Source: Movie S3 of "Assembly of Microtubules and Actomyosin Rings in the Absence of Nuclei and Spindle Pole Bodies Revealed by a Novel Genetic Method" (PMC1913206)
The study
The authors use the temperature-sensitive Schizosaccharomyces pombe mutant cdc16-116 to study how the nucleus and spindle pole bodies relate to the organisation of the cytoskeleton. Cdc16p is part of a GTPase activating complex that regulates Spg1p in the septation initiation network, the signalling pathway that controls cytokinesis.

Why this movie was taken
It shows a field of live cdc16-116 cells arrested in interphase (S phase). In the general protocol, cells get 12 mM hydroxyurea for 6 h at 24°C, then are shifted to 36°C, still in the drug, to inactivate Cdc16p. The strain appears to be the one expressing both Uch2p-GFP (nuclear envelope) and Rlc1p-GFP (a myosin regulatory light chain-related protein of the actomyosin ring); the caption does not restate it. Both markers are green. Single panel. The methods give confocal 3D time-lapse with 0.6 µm steps every 2.5 min for Rlc1p-GFP; no clock or scale bar is printed.

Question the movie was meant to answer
How do the nuclear and ring markers behave over time in these arrested cells, and where in the cell is any change seen?

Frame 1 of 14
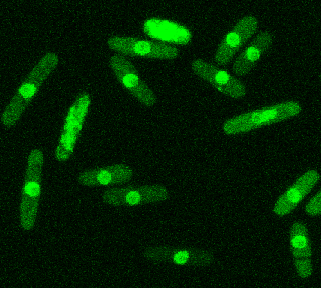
Fission yeast are rod-shaped cells that divide by closing an actomyosin ring at mid-cell and building a septum behind it. Microtubules normally hold the nucleus near the centre, and at mitotic entry the protein Mid1p marks the overlying cortex, so the ring forms where the nucleus lies. The septation initiation network (SIN), signalling from the spindle pole body through the GTPase Spg1p, then drives ring maturation and septation. Cdc16p, with its partner Byr4p, keeps Spg1p off in interphase. Here hydroxyurea starves DNA replication of nucleotides and blocks mitosis, while heat inactivates Cdc16p, so the experiment asks whether an unrestrained SIN can build rings without mitosis, and where.

Most cells look like arrested interphase cells: each has one round Uch2p-GFP nucleus, usually near the middle, and diffuse cytoplasmic signal, probably largely unassembled Rlc1p. One cell shows a few faint specks on the cortex beside its nucleus, possibly early Rlc1p clusters, though a single frame cannot establish this. Another already carries a dark line across it, probably a septum, with a visible nucleus on only one side, which would fit septation without nuclear division. The two intensely, unevenly fluorescent cells are probably dead or sick and uninformative.

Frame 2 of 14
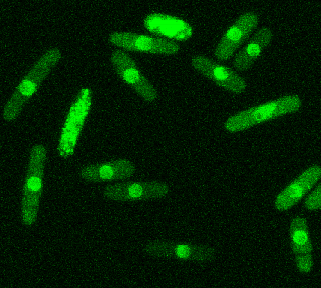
The cells remain in their interphase arrest: each still has a single Uch2p-GFP nucleus in about the same place along its length, and none has divided it. Most nuclei are round, but the large cell at the right has an irregular, elongated one from the start, so its cell-cycle state is less certain. For the rest, the hydroxyurea block on mitosis appears to be holding, and interphase microtubules are probably still keeping the nuclei in position.

Rlc1p has not yet gathered into a ring anywhere, and the cytoplasmic signal stays diffuse. The cortical speck beside one nucleus is no longer a compact spot, though faint streaks remain on that side, and this nucleus has edged a few per cent of the cell's length away and begun to flatten there. This could be an early ring site in flux or a shift of focus. If Cdc16p is already inactive, the SIN has not yet produced a detectable ring in these cells, perhaps because Spg1p activation and myosin recruitment take time.

The cell with the probable septum keeps its dark line and its one visible nucleus on the same side.

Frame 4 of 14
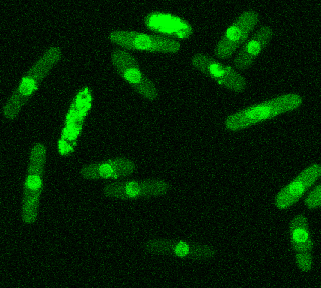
At least two arrested cells are now gathering Rlc1p beside an undivided nucleus, in what are probably actomyosin rings. In the cell lying beside the close pair, Rlc1p clusters appear on opposite sides of the cortex next to the nucleus and persist, as expected for a ring seen edge-on. The earlier speck there was therefore probably a ring precursor. The most likely cause is that losing Cdc16p leaves Spg1p active, so the SIN promotes ring assembly despite the hydroxyurea block.

As the clusters form, this cell's nucleus becomes deeply notched on the side facing them and shifts by about 7% of the cell length toward the nearer cell end. The forming ring or attached actin cables may be pressing on or pulling the nuclear envelope, or microtubules may be moving the nucleus; the frames cannot separate these.

In a long cell near the two bright ones, Rlc1p clusters form on both flanks of the nucleus itself, and the envelope is drawn out into points toward them. This nucleus sits within the ring plane instead of beside it.

A shorter cell has new specks beside its nucleus, perhaps an earlier stage. Most other cells still show no ring.

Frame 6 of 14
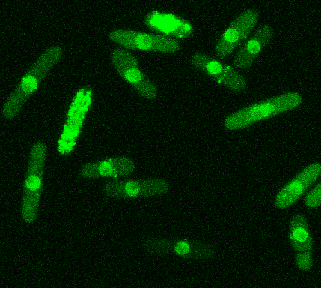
The cell beside the close pair is organising Rlc1p into a ring while its nucleus moves away from that site. Rlc1p clusters stay on opposite sides of the cortex, and fainter spots now bridge them across the cell, as expected for a ring seen edge-on. The ring site stays put while the nucleus loses its notch, rounds up and drifts further toward the nearer cell end, leaving a gap. This is therefore nuclear displacement, with no sign of nuclear division. The rounding suggests that whatever deformed the envelope has eased. Direct pushing by the ring explains the widening gap less well, since the nucleus no longer touches it; microtubules or actin cables could be moving it, but neither is labelled.

The shorter cell now has persistent Rlc1p clusters on both sides of its cortex, just beside a round nucleus that has hardly moved. Ring assembly can thus begin before obvious displacement, probably driven by active SIN. Most neighbours still lack rings, so entry is asynchronous.

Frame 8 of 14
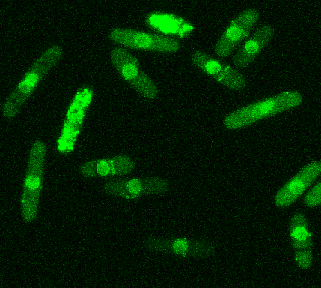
More arrested cells are now recruiting Rlc1p to the cortex while each keeps one nucleus, so ring assembly is spreading asynchronously, probably as Spg1p stays active without Cdc16p. In the shorter cell, Rlc1p now spans the cell as a nearly continuous band, with the nucleus just clear of it. It seems to be repeating the first cell's sequence, in which displacement has now paused.

New Rlc1p clusters lie beside the nucleus in its lower neighbour and at one edge of the nucleus in the larger cell of the close pair, and they flank the nucleus in the septated cell and the isolated dim cell. Rings thus appear to start near the nucleus, consistent with local cortical cues such as Mid1p, which is a nucleus-derived cue in this species (PMC4425460) but is not labelled here.

In the cell beneath the brightest one's neighbour, the nucleus moves along its axis before a clear ring is visible. Faint cortical Rlc1p is just appearing beside it, so this does not show movement independent of a ring.

In the long cell whose nucleus lay within its ring plane, the nucleus becomes elongated and loses its width at that plane while staying one body. Squeezing by the ring fits the position of the narrowing better than a random change of shape, although early mitosis is not excluded.

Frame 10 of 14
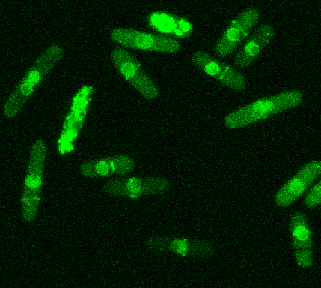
The unrestrained SIN now appears to be taking arrested cells beyond ring assembly. In the shorter cell, the Rlc1p band becomes continuous, then shortens from about 14 to 9 in units where the cell is about 20 wide, and brightens, as expected for a ring that compacts and constricts. The first ring cell's band also shortens to about three-quarters of its full width, while its nucleus stays parked to one side. Two rings tightening at a fixed site make constriction likelier than a change of focus.

The larger cell of the close pair seems to be starting the same separation: its nucleus slips slightly from the Rlc1p clusters toward one end. Where clusters still lie against or flank the nucleus, as in the shorter cell's lower neighbour and the isolated dim cell, the envelope becomes less regular.

A long cell breaks the pattern I proposed: Rlc1p now crosses it almost a quarter of the cell length away from its central nucleus. That nucleus has moved only about 3% of the cell length since the first frame, so displacement during this movie did not create the gap.

In the cell with the elongated nucleus, the envelope is now longer and two-lobed, with its waist where the Rlc1p clusters formed. A ring closing around the nucleus would explain this; nuclear division is not established.

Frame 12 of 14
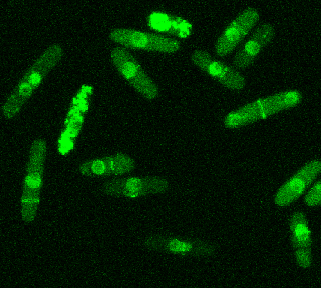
One cell escapes the arrest and divides its nucleus. The large cell at the right starts with one irregular, central Uch2p-GFP nucleus, which resolves into two bodies on either side of mid-cell and then two near opposite ends, some four-fifths of the cell length apart. That fast, symmetric separation fits anaphase spindle elongation, though no spindle is labelled. Rlc1p forms spots between the nuclei, then a full-width ring where the parent nucleus lay. This cell is an internal contrast: ordinary mitosis leaves the ring between two nuclei, whereas displaced arrested cells keep one nucleus to one side.

In the shorter cell, the Rlc1p bar stays at about half the cell's width and then dims, while the nucleus withdraws further. It remains a tightened ring, although the dimming leaves its completion uncertain. The first ring cell's band continues to shorten, to about two-thirds of its full width, as its nucleus drifts back toward it; displacement is thus reversible. The long cell's off-centre ring sharpens without narrowing, while its nucleus holds still.

The two-lobed nucleus now looks like two unequal, close bodies on either side of its ring plane, and the isolated dim cell's nucleus begins to bulge past its own flanking clusters. Pinching by the ring is plausible. The bodies stay close together, unlike the anaphase nuclei in the dividing cell.

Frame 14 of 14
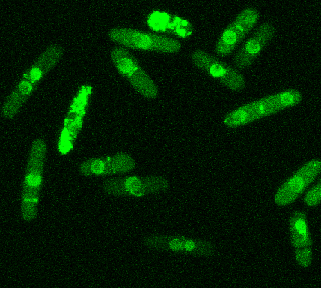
Rings are now acting at different stages. In the cell that divided its nucleus, Rlc1p contracts stepwise from a full-width line to a central spot about two-fifths as wide, so its ring is well on the way to closing. Its daughter nuclei retreat from the cell ends toward the middle of each half, probably because the anaphase spindle has disassembled and interphase microtubules are recentring them.

Rings tighten in mononucleate cells too. In the larger cell of the close pair, the band shrinks to about half the cell width while the nucleus withdraws by about a tenth of the cell length. In another, Rlc1p condenses into a shortening bar against one face of the nucleus, which shifts the other way. The first ring cell's nucleus returns until it touches its shrinking ring, which then blends into the nuclear edge. The long cell's off-centre ring narrows modestly. The shorter cell has lost its bar; one cortical spot remains in line with it, perhaps a remnant or a new ring beginning.

Other nuclei seem caught in the ring. In the septated cell, most of the nucleus has moved to one side of its Rlc1p plane, leaving a thin tail across it. In the cell with two unequal bodies, Rlc1p lies between them, and the isolated dim cell's nucleus resolves into two touching bodies on either side of its ring plane. Nuclear pinching or slow, abnormal mitosis could explain these. In mitotically arrested cells of this species, nuclei that stay within the ring are cut, whereas displaced ones escape (PMC7814194).

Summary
Fission yeast normally build the actomyosin ring near the nucleus during mitosis, then SIN signalling matures and closes it. Cdc16p restrains Spg1p and hence the SIN. Here Cdc16p is inactivated by heat while hydroxyurea blocks replication, and several cells build Rlc1p rings around or beside undivided nuclei, probably because Spg1p stays active.

If each frame is one 2.5 min time point, the movie lasts about 32 min; no clock confirms this. By frames 3–4 (about 5–7 min), the first cell gathers Rlc1p beside a notched nucleus, which then rounds up and moves toward one end by frames 7–8 (about 15–17 min), in all by nearly a fifth of the cell length. Other cells follow asynchronously through frame 14. Several rings then tighten: those of the first ring cell, the shorter cell and the larger cell of the close pair fall to about half the cell width or less.

Nuclei meet two fates. Some move clear of the ring. Others stay within its plane and are narrowed there, ending as two close bodies in two cells and as one body with a tail in the septated cell. One more cell separates its nuclei between frames 10 and 12 (about 22–27 min) and its ring is more than half closed midway between them by frame 14, so the arrest is not uniform.

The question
In several cells that keep one nucleus, Rlc1p gathers on the cortex beside or around a roughly central nucleus. The nucleus then moves along the cell axis, leaving the ring near its original position. The first ring cell (frames 3–8), the shorter cell (frames 4–14) and the larger cell of the close pair (frames 7–14) show this best. These rings can start to constrict without nuclear division.

The long cell is an exception: its ring forms almost a quarter of the cell length from a central, stationary nucleus (frames 10–14). The movie does not show what moves nuclei, because microtubules, actin cables and spindle poles are unlabelled. It has no matched control, but elsewhere cdc16-116 cells held in hydroxyurea and heated made septa with interphase microtubules, whereas wild-type cells did not (PMC2213707). Complete ring closure is not clearly seen in a mononucleate cell here.

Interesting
1. The first ring cell's nucleus is notched beside the Rlc1p clusters, retreats, then returns to touch the ring as the ring shrinks. Displacement is therefore reversible and may need continuing force. In mitotically arrested cells, actin cables and ring closure displace nuclei (PMC7814194); whether this applies in interphase is open. I am sure of the movement, but not of its cause. Imaging microtubules, actin and spindle poles, with separate drug depolymerisation, would test this.

2. The long cell's ring assembles far from its central nucleus, which hardly moves in the movie. Cortical cues may be misplaced, or may mark a nuclear position from before filming. The offset is clear, but it is one cell. Imaging Mid1p with the nucleus from before the temperature shift, and repeating this without Mid1p, would separate these ideas.

3. In three cells the Rlc1p clusters flank the nucleus before it narrows or splits, and the narrowing lies at their plane. The nucleus may be pinched by a ring it failed to escape. Incomplete mitosis after escape from hydroxyurea is the main alternative, though these bodies stay close while the dividing cell's nuclei fly apart. Pinching seems likelier, but is unproven. Labelled tubulin, histone and spindle poles would show whether a spindle forms and DNA separates; preventing ring assembly would test the mechanical explanation.

